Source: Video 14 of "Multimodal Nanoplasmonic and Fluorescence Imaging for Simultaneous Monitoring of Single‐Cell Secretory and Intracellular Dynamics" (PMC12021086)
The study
The authors combine a gold nanohole sensor, which maps secreted molecules without labels, with fluorescence and bright-field imaging of single living cells isolated in open-top polymer microwells (150 µm diameter).

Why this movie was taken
It belongs to a set (Videos 10-14) showing one IgM-secreting rat B2A2 hybridoma cell, stably transduced with the PIP-FUCCI cell cycle reporter, in separate channels. From the text order, this is the SYTOX channel; the file caption does not name it. SYTOX deep red, in the medium, enters a cell and binds DNA only if the membrane loses integrity; its signal is the death indicator. Single panel. The thin white line is the cell boundary segmented from bright-field images; the dashed circle is not explained but probably marks the microwell. In the processed fluorescence maps, pixels outside the cell contour are set to zero. One frame every 15 min for 20 h (printed clock 0 to 1200 min). No scale bar is visible.

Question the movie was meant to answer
What is the membrane integrity (viability) of this cell over the observation period?

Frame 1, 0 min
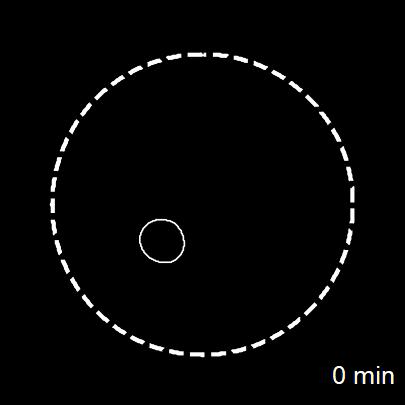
The hybridoma is a lymphocyte-derived cell that divides indefinitely while making IgM, a large pentameric antibody that it assembles in the ER, carries through the Golgi and releases by exocytosis. All of this depends on an intact plasma membrane, which holds the ion gradients, keeps ATP and enzymes in, and excludes bulky, charged dyes. SYTOX in the medium tests that barrier: if the membrane fails, as in necrosis or late apoptosis, the dye reaches the nucleus, binds DNA and becomes strongly fluorescent. Over 20 h the experiment asks whether this isolated cell keeps its barrier, so that its secretion and cell-cycle signals can be read as those of a living cell.

At the start, the cell excludes the dye: no SYTOX signal is visible inside its contour, so its DNA is still shielded and it has evidently survived loading into the well. Its nearly round outline fits a non-adherent lymphoid cell. In the companion bright-field movie of this cell, the well rim lies outside the dashed circle, which is therefore an inner zone rather than the wall; if that rim is the 150 µm well, the outlined cell is roughly 17-18 µm across, and the contour runs slightly outside the cell's dark edge. Darkness does not rule out early apoptosis, when the membrane still holds, and dye outside the contour would be masked.

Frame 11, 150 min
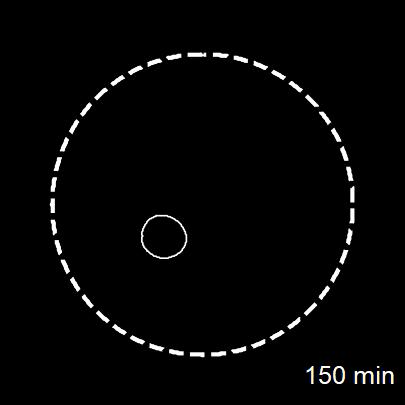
The hybridoma keeps its plasma membrane sealed through the first 2.5 h: no SYTOX signal appears inside its contour at any point, so the dye still has no visible access to its DNA. Confinement in the well and repeated imaging have therefore not caused detectable membrane failure.

The cell's outline also argues against a death process already under way. Its projected size is about the same at the end as at the start, with neither the sustained swelling typical of necrosis nor the shrinkage typical of apoptosis. It becomes slightly oval, most clearly around 120 min, and is nearly round again by 150 min. In lymphoid cells, actomyosin tension in the cortex produces such reversible changes, and that is probably the cause here, although variation in the bright-field segmentation could contribute. The cell ends only about 2 µm from where it began, as expected of a weakly adherent cell that is settling or jostling rather than migrating.

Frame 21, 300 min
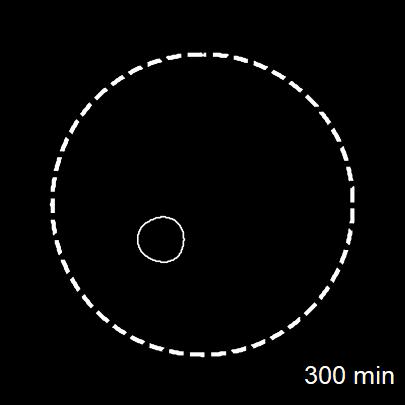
The hybridoma still excludes SYTOX at 5 h: its interior stays dark throughout, so its membrane barrier shows no detectable failure.

Its shape keeps changing and recovering. The long axis swings by roughly 50-60° between 180 and 195 min, lies obliquely the other way at 225 min, and the cell is close to round again from about 255 min. Shifting actomyosin tension in the cortex probably drives this, although passive rolling of an oval cell would give a similar outline. The small notch in the outline at 195 min is not membrane infolding: the companion bright-field movie shows a smooth cell edge there, so it comes from the contour. There is no sustained blebbing or shrinkage to suggest apoptosis.

The cell's projected area drifts up by roughly 8-9%, just under 1 µm in diameter. Biosynthetic growth between divisions could produce this, but slight flattening or contour variation could too; the increase is too small and gradual to suggest necrotic swelling. The cell's net displacement is again under 2 µm, so it remains essentially in place.

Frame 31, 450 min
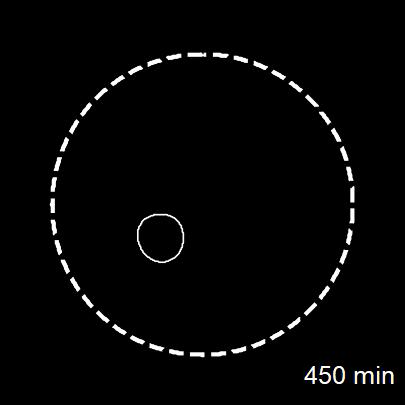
The hybridoma keeps its membrane barrier through 7.5 h: SYTOX still finds no visible route to its DNA, and the interior stays dark throughout. This makes gradual damage from imaging or isolation less likely, and implies that the cell is maintaining and repairing its membrane while it presumably keeps adding vesicle membrane through secretion; neither process is visible here.

The cell goes on enlarging. Its projected area peaks around 405 min, about 8% above its 300 min value, and is still about 5-6% above it at 450 min, roughly 16% above the start. Slow growth would do this, and slight flattening or contour variation could contribute. The cell shows no lasting shrinkage or blebbing, and no cleavage furrow.

The cell also makes its first large excursion. It shifts about 3 µm by 390 min, mostly inward, then about 4 µm back and outward by 405 min, before settling less than 1 µm from its 300 min position. Debris on the well floor in the companion bright-field movie hardly moves between these frames, so the cell itself was displaced. The immediate reversal fits a weakly attached cell being rolled or jostled better than directed crawling.

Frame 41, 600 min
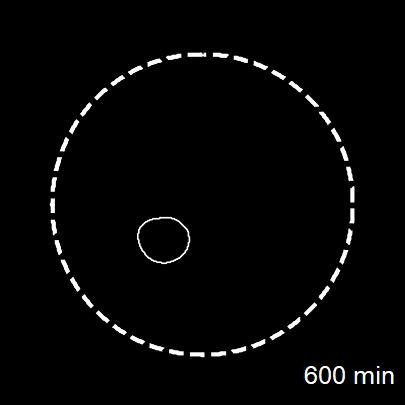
The hybridoma reaches 10 h with its membrane barrier intact: SYTOX remains undetectable inside its contour throughout, so its DNA is still shielded from the dye.

The case for growth strengthens. The cell's projected area rises by a further 5-8% by around 525-540 min and stays near that level, leaving it about 19-20 µm across compared with roughly 17-18 µm at the start. A cell building proteins and membrane before division could enlarge this slowly. In the companion PIP-FUCCI channels of this cell, the reporter that is degraded in S phase stays low while the geminin-type reporter climbs, the pattern expected during DNA replication (PMC11564245), which fits growth. Flattening against the floor would also widen its outline, and the movie does not show its height. Necrotic swelling is less likely, because the dye stays out.

The cell is slightly elongated at 555 min; by 600 min its long axis lies nearly at right angles to that and one side is flatter. Cortical tension or passive rolling probably explains this. It shows no cleavage furrow or sustained blebbing, and its individual shifts are mostly around 2 µm or less.

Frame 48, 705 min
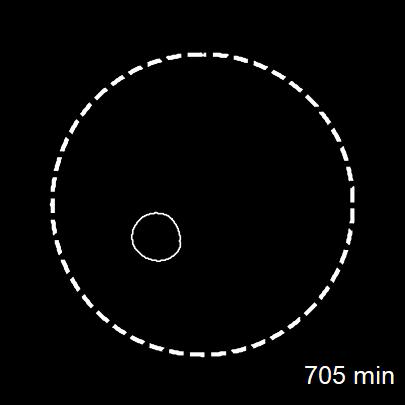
The hybridoma still holds its membrane barrier at 11.75 h: SYTOX remains undetectable inside its contour, so there is no sign that dye is reaching its DNA.

Its enlargement has paused or become too slow to detect. The cell stays about 19-20 µm across, keeping its earlier gain without adding a clear further increase, so the outline neither strengthens the case for growth nor suggests swelling or collapse. The elongation seen at 600 min turns to a different axis by 615 min and is largely gone by 630 min; blunt corners then appear on different sides, as expected from shifting cortical tension or passive rolling. Being nearly round at 705 min does not by itself indicate mitotic rounding, since the cell has repeatedly been this round before.

The cell is more mobile late in this interval, shifting about 3 µm inward between 675 and 690 min and about 3.5 µm back outward by 705 min, when it ends about 3 µm from its 600 min position. The steps change direction, which favours weak attachment and jostling over sustained migration, though brief active crawling remains possible.

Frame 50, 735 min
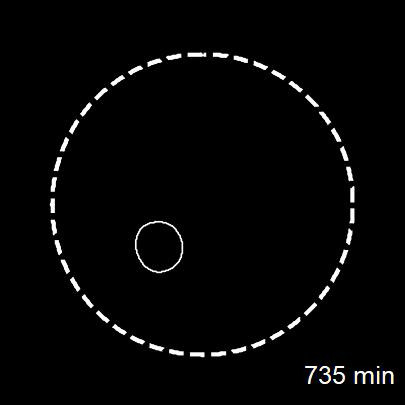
The hybridoma keeps SYTOX out through 12.25 h, with no signal inside its contour, so the larger movements of this period happen in a cell whose membrane barrier still appears intact.

Its mobility continues rather than settling. The cell shifts only about 1 µm by 720 min, then about 3 µm by 735 min, ending roughly 4 µm from its 705 min position. It becomes almost evenly round at 720 min and then slightly oval, with its long axis close to the direction of the larger step. This could reflect a brief crawl driven by cortical actomyosin, but a weakly attached cell rolling or pushed by fluid could look the same, and one mild elongation cannot decide between them.

The cell remains about 19-20 µm across, so the shape change redistributes its outline without clear growth or shrinkage. It shows no cleavage furrow, and its roundness at 720 min is too brief and familiar to indicate mitosis.

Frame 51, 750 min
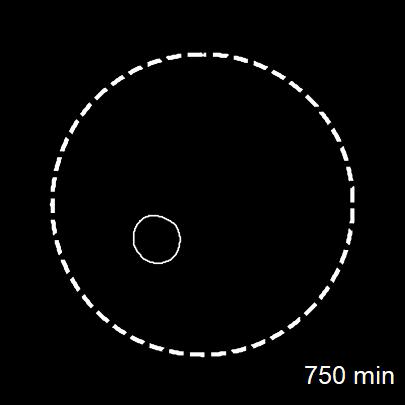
The hybridoma still excludes SYTOX at 12.5 h, with no signal inside its contour, so it remains mobile without any detectable loss of its membrane barrier.

The cell moves about 3 µm in these 15 min, as large a step as the previous one but in nearly the opposite direction, back along the long axis it had at 735 min. Travel along that axis fits a cell polarised by its cortex, but the reversal does not fit sustained crawling, and the cell stays only slightly oval, with no extended front or trailing tail. A flattened face appears on the side toward the well centre, oblique to the movement, so it does not mark a clear leading edge. Weak attachment with rolling or fluid drift therefore remains at least as likely as active crawling.

The cell's outline is about 5% smaller in area, within its usual variation and easily explained by rounding up or contour error. It shows neither apoptotic shrinkage nor a cleavage furrow.

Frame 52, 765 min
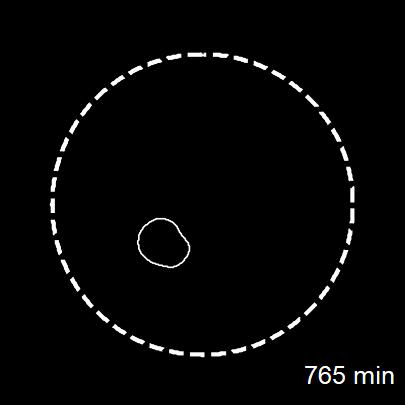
The hybridoma now reshapes more strongly than before, while its plasma membrane still keeps SYTOX out at 12.75 h. The face that was flattened at 750 min, toward the well centre, has become a shallow indentation, and beside it the cell bulges into a broad, smaller lobe. The companion bright-field image of this cell shows cell material filling that lobe, so it is a real change of shape. Such a shape requires uneven cortical tension, so passive rolling alone explains it less well than the earlier ovals.

The cell's centre shifts about 3 µm, roughly toward the lobe, which fits a cortex-driven protrusion pulling the body along and modestly favours active crawling. A large bleb pushed out where the cortex has weakened would look similar.

An early cleavage furrow is the other possibility, but the evidence is against it. The opposite side is only slightly flattened, so the waist is one-sided, and the companion geminin-type reporter shows a single nuclear mass lying in the main body, outside the lobe, with no second mass of chromatin to divide off. The outline changes little in area, and one smooth lobe without dye entry gives no clear sign of apoptotic blebbing.

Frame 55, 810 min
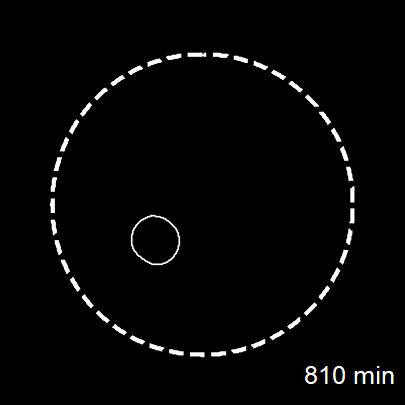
The hybridoma takes back the asymmetric shape it had at 765 min, without admitting SYTOX: its interior stays dark through 13.5 h, so the lobe was not a sign of membrane failure. The indentation is gone by 780 min and does not return, leaving one undivided outline, whereas a productive cleavage furrow would have deepened into two daughters. A brief protrusion or bleb that the cortex pulled back in explains it better.

The cell then becomes oval at 795 min and is nearly round again by 810 min, about 19 µm across. Its centre barely moves by 780 min, shifts about 2 µm by 795 min, then about 3.5 µm toward the nearer well wall. This last step runs away from the former lobe and obliquely to the long axis, so that lobe did not lead sustained migration. Weak adhesion with rolling or drift, perhaps mixed with short-lived crawling, fits better.

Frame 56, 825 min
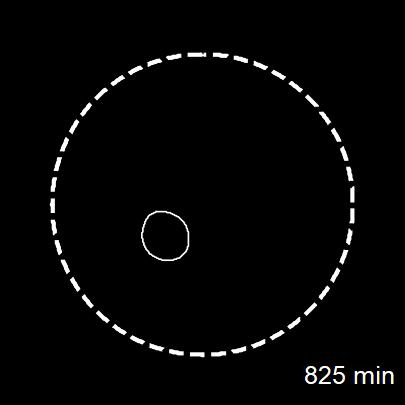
The hybridoma is still loosely held on the well floor and still membrane-tight: at 13.75 h its interior shows no SYTOX signal, so its DNA stays shielded while the cell moves.

The cell reverses its last step, shifting a little over 4 µm roughly toward the well centre, its largest 15 min move so far. It also goes from nearly round to a mild oval with blunt corners, about 10% longer than wide, with the long axis lying steeply across the direction of travel. A crawling lymphoid cell usually elongates along its path, with a front and a trailing uropod; neither is evident here. The reversal and sideways oval therefore favour rolling or fluid drift, with cortical tension probably altering the outline, although a brief crawl between frames could be missed.

The cell's area changes little, and it shows no indentation, lobe or furrow, so nothing suggests apoptotic shrinkage, necrotic swelling or division.

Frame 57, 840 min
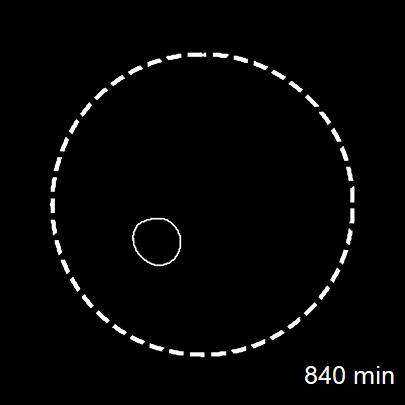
The hybridoma swings back toward the nearer well wall while its membrane still keeps SYTOX out: no signal appears inside its contour at 14 h, so there is no sign of dye reaching its DNA.

The cell shifts about 4 µm, largely undoing its previous step. This is its second reversal in a row, which points further away from directed migration, since a polarised lymphoid cell usually keeps its heading for some time. It stays slightly elongated across the path, with a flattened side facing the wall and no leading protrusion or trailing uropod. A weakly attached cell sliding with fluid, or rolling about its long axis, could keep this orientation. The displacement belongs to the cell and not to the stage: debris on the well floor in the companion bright-field movie shifts by less than half a micrometre between frames.

The cell becomes a little rounder, with a blunt corner that probably reflects local cortical tension. Its area changes little, and it shows no furrow, blebbing, shrinkage or swelling.

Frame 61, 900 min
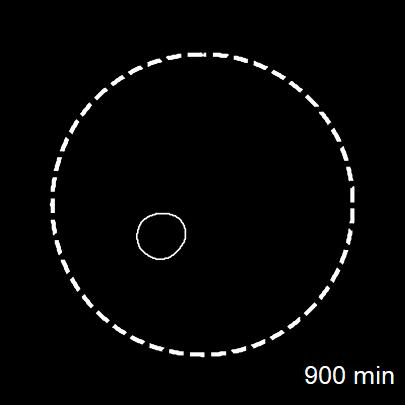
The hybridoma reaches 15 h with its plasma membrane still excluding SYTOX: its interior stays dark throughout, so there is no sign that dye reaches its DNA.

The cell becomes calmer for most of this hour. Its steps drop from about 4 µm to roughly 1.5-2 µm and keep changing direction, bringing it back within about 0.5 µm of its 840 min position by 885 min. It then shifts about 2.5 µm roughly toward the well centre. Such back-and-forth motion still fits a weakly held cell jostling on the floor better than directed migration.

The cell tapers slightly at 855 min, rounds up, and is mildly oval at 900 min, its long axis now turned well away from its 840 min orientation and closer to its last step. Cortical tension pushing a brief crawl could align it this way, but without a clear front or uropod, rolling remains plausible. Its area dips by about 5% at 855-870 min and recovers by 885 min, too brief for apoptotic shrinkage; it stays about 19 µm across, with no furrow, blebbing or swelling.

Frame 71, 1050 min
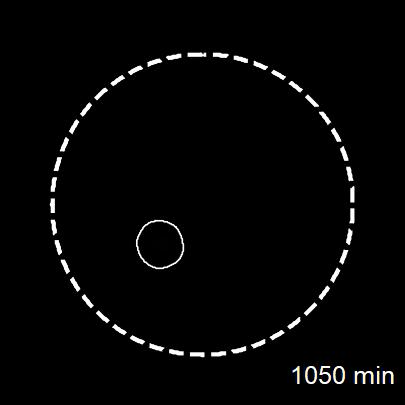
The hybridoma probably keeps its plasma membrane sealed through 17.5 h, but its interior is no longer completely dark. An extremely faint signal near the cell centre flickers in at 930-960 min, is absent at 975 min, and is present in every frame from 990 min. It stays at the very bottom of the display range, far from what a dye-filled nucleus should give: a related dye, SYTOX Green, brightens over 500-fold on nucleic acid (PMC5574961). It overlies the nucleus, where the companion geminin-type PIP-FUCCI reporter has become bright and is still being retained, so reporter light leaking into this channel is the likelier cause. A very slight dye leak cannot be excluded.

The cell's cortex keeps remodelling its edge. Two faces flatten around a blunt corner by 930 min and round off by 945 min; a sharper corner toward the well centre at 1005 min gives way to a smooth oval by 1020 min. Local actomyosin tension, or a small protrusion soon withdrawn, probably explains this.

Neither corner leads to sustained crawling. The cell shifts about 2 µm by 930 min, 3 µm by 945 min and 3 µm back by 960 min, then mostly moves less, ending about 3.5 µm from its 900 min position and nearer the wall. It remains about 19 µm across, without swelling, shrinkage or a furrow.

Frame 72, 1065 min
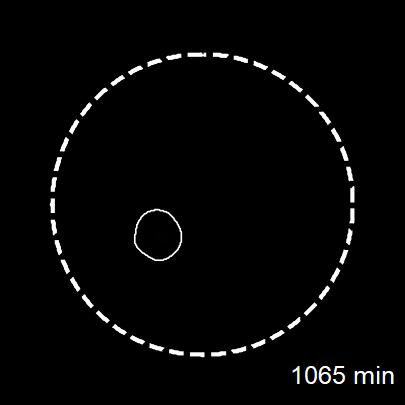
The hybridoma makes another large step, about 4 µm in 15 min, with no sign of membrane failure accompanying it: the barely perceptible signal near its centre persists at 17.75 h but does not jump, whereas dye flooding the nucleus should brighten it strongly.

The cell moves mainly alongside the nearer well wall and slightly inward. It also changes from nearly round to just under 10% longer than wide, with its long axis along the direction of travel. That alignment, unlike the sideways ovals at 825 and 840 min, fits a brief crawl in which cortical actomyosin draws the cell out along its path. The face toward the wall flattens and ends in a blunt corner at the rear, perhaps a contracting trailing edge, but the cell shows no narrow uropod or distinct leading protrusion. Rolling or fluid drift therefore remains possible.

The cell's outline is about 5% larger in area, within its earlier variation, so it indicates neither growth nor necrotic swelling. No furrow or blebs appear.

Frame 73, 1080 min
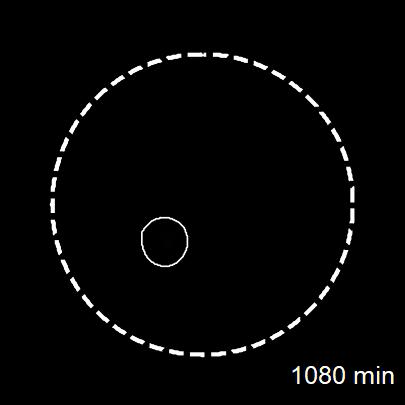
The hybridoma stays mobile while its membrane apparently still holds at 18 h: the faint central signal remains at the limit of detection, nothing like the bright nucleus expected once SYTOX reaches DNA.

The cell shifts nearly 4 µm, as far as in the previous interval and again mostly alongside the nearer well wall, but this time largely back the way it came. Its flattened wall-facing side rounds out, while a new short flat face with a blunt corner appears on the side it is leaving. Cortical contraction at a trailing edge could produce this, as in a crawling lymphoid cell. However, the cell becomes slightly rounder, only about 6% longer than wide, instead of stretching along its path, and shows no uropod or leading protrusion. A cell crawling with a stable front would not usually turn back so soon, so the reversal weakens the case for active crawling made at 1065 min, and rolling or fluid drift fits at least as well.

The cell stays about 19 µm across, with no furrow, blebbing, swelling or clear shrinkage.

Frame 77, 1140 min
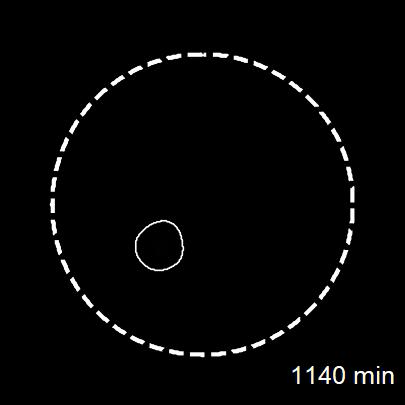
The hybridoma apparently keeps its membrane barrier through 19 h: the very faint central signal persists in every frame but does not build toward the bright nucleus that SYTOX entry should produce. The companion nuclear reporters of this cell stay bright, which fits a nucleus and membrane that still retain their proteins.

The cell's burst of movement does not continue. Its steps fall from nearly 4 µm to roughly 1-2 µm and partly reverse, leaving it about 2.5 µm closer to the wall. This argues against sustained migration and fits a weakly held cell jostling on the floor.

The cell stays nearly round until 1125 min, then becomes asymmetric by 1140 min: two flattened faces converge on a blunter, narrower end that points away from its last step. A contracting rear in a crawling lymphoid cell could look like this, but the taper is broad and the step small, so local cortical tension without real crawling is as likely, and contour error could add to it.

The cell remains about 19 µm across, with no furrow, blebbing, swelling or shrinkage.

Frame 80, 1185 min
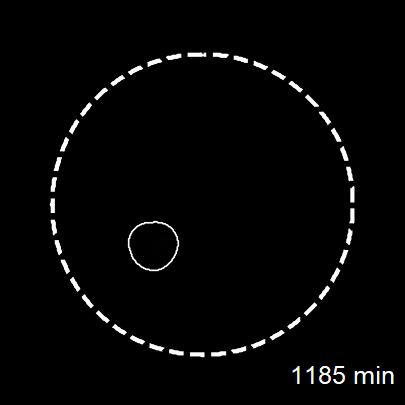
The hybridoma still shows no clear SYTOX entry at 19.75 h: the signal near its centre stays barely perceptible and does not rise, so its membrane barrier remains apparently intact with one 15 min interval left to run.

The cell loses its 1140 min taper by 1155 min as it shifts just under 2 µm obliquely away from that end. A briefly contracting rear could do this, but the cell then slows to about 1 µm and by 1185 min jumps about 3.5 µm back, mostly alongside the nearer well wall. This reversal weakens the case for a persistent rear and again favours weak adhesion with rolling or drift.

The cell is mildly oval at 1155 and 1170 min, its long axis pointing roughly toward the wall, then becomes a rounded triangle with one flattened face. That face lies beside the path, marking neither front nor rear, so local cortical tension or contour error explains it better than crawling. The cell stays about 19-20 µm across, with no furrow, blebbing, swelling or shrinkage.

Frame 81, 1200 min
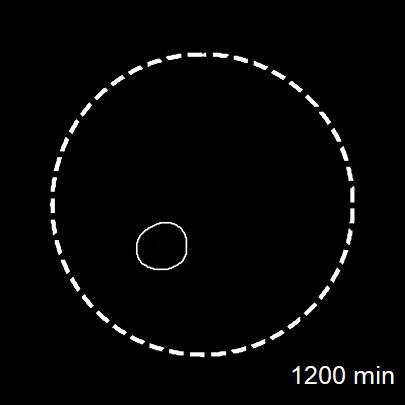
The hybridoma completes the 20 h observation with its plasma membrane apparently intact: only a barely perceptible signal persists near its centre, nothing like a nucleus filled with SYTOX. It overlies the nucleus, where the companion PIP-FUCCI reporters are now at their brightest, so light leaking from them into this channel probably explains it, although a minute dye leak cannot be excluded. A cell that still retains such bright nuclear reporters is unlikely to have lost its membrane, so its secretion and cell-cycle signals can reasonably be read as those of a membrane-intact cell. This movie shows no dying cell for comparison, and dye exclusion cannot rule out early apoptosis at the very end, but 20 h without shrinkage or sustained blebbing makes an ongoing death process unlikely.

The cell shifts about 3.5 µm, obliquely away from the nearer wall. Its single flattened face now lies partly toward the rear of this step, and its body is mildly oval, oblique to the path. A contracting rear could do this, but rolling of a weakly held cell would look much the same. The cell remains about 19-20 µm across and undivided. Both PIP-FUCCI reporters being high in the companion channels is the pattern of G2 (PMC11564245), so it has probably replicated its DNA and not yet divided.

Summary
A secreting hybridoma depends on a sealed plasma membrane to hold its ion gradients and ATP while it exports IgM. SYTOX tests that seal, because the dye lights up DNA only if the membrane fails. This cell's interior is dark until 915 min. An extremely faint central signal then flickers in and persists from 990 to 1200 min, never approaching a dye-filled nucleus, so the barrier apparently holds for 20 h.

The cell enlarges from about 17-18 µm across to 19-20 µm by around 525 min (taking the well rim in the companion bright-field movie as 150 µm), then stays near that size without dividing. Growth fits, because the companion PIP-FUCCI channels show the S-phase-sensitive reporter lost at about 75-105 min and recovering gradually from about 600 min, while the geminin-type reporter climbs: the cell probably passes through S phase into G2 (PMC11564245). Its outline keeps shifting between round, oval and blunt-cornered, probably through cortical actomyosin tension, rolling or both. The strongest change, an indentation and lobe at 765 min, is gone by 780 min.

The cell makes a first large excursion at 390-405 min, and from about 690 min it often makes 3-4 µm steps (for example at 705, 825, 840, 1065 and 1080 min), which often reverse. It ends only about 2 µm from its starting position, as a weakly attached cell would.

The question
The cell's membrane appears intact, so by this criterion it is viable throughout. The faint late signal stays below 1% of the display range. It overlies the nucleus, where the PIP-FUCCI reporters have become very bright, so spectral bleed-through is the likelier explanation; a slight dye leak is not excluded. The retained, bright nuclear reporters and the lack of lasting shrinkage or blebbing support an intact membrane.

The movie answers the membrane-integrity question fairly clearly, but viability only partly. It includes no dead cell as a positive control and no intensity scale, so a weak leak could be missed. Early apoptosis leaves the membrane sealed, and the channel's identity is inferred from text order.

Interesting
First, the cell's projected area rises by roughly 20%, mostly before 525-540 min, then levels off while the companion reporters suggest late S phase and G2. I am moderately sure of the enlargement and think growth likely, but flattening could contribute. Volume or dry-mass imaging, aligned with PIP-FUCCI, would separate these.

Second, the cell becomes more mobile yet gains little net displacement: its average 15 min step is about 0.8 µm in the first 5 h and 2-2.5 µm after 690 min. Debris on the well floor moves less than 0.4 µm between frames, so this is not stage drift. Its adhesion could have weakened, or intermittent crawling could have begun. I am confident of the steps but not of their cause; faster imaging and myosin or actin inhibitors would test it.

Third, the lobe at 765 min disappears within 15 min without dye entry. The companion bright-field frame shows it filled with cell material, and the nuclear reporter is a single mass outside it, so a withdrawn protrusion or a large non-lethal bleb is more likely than an aborted furrow. I am fairly sure the lobe is real, less sure which it is. Minute-scale imaging of cortical actin in further cells would distinguish these.

Fourth, the faint late signal appears as the nuclear reporters near their maximum. Bleed-through is my favoured reading, with moderate confidence; a reporter-positive cell imaged without SYTOX would test it.

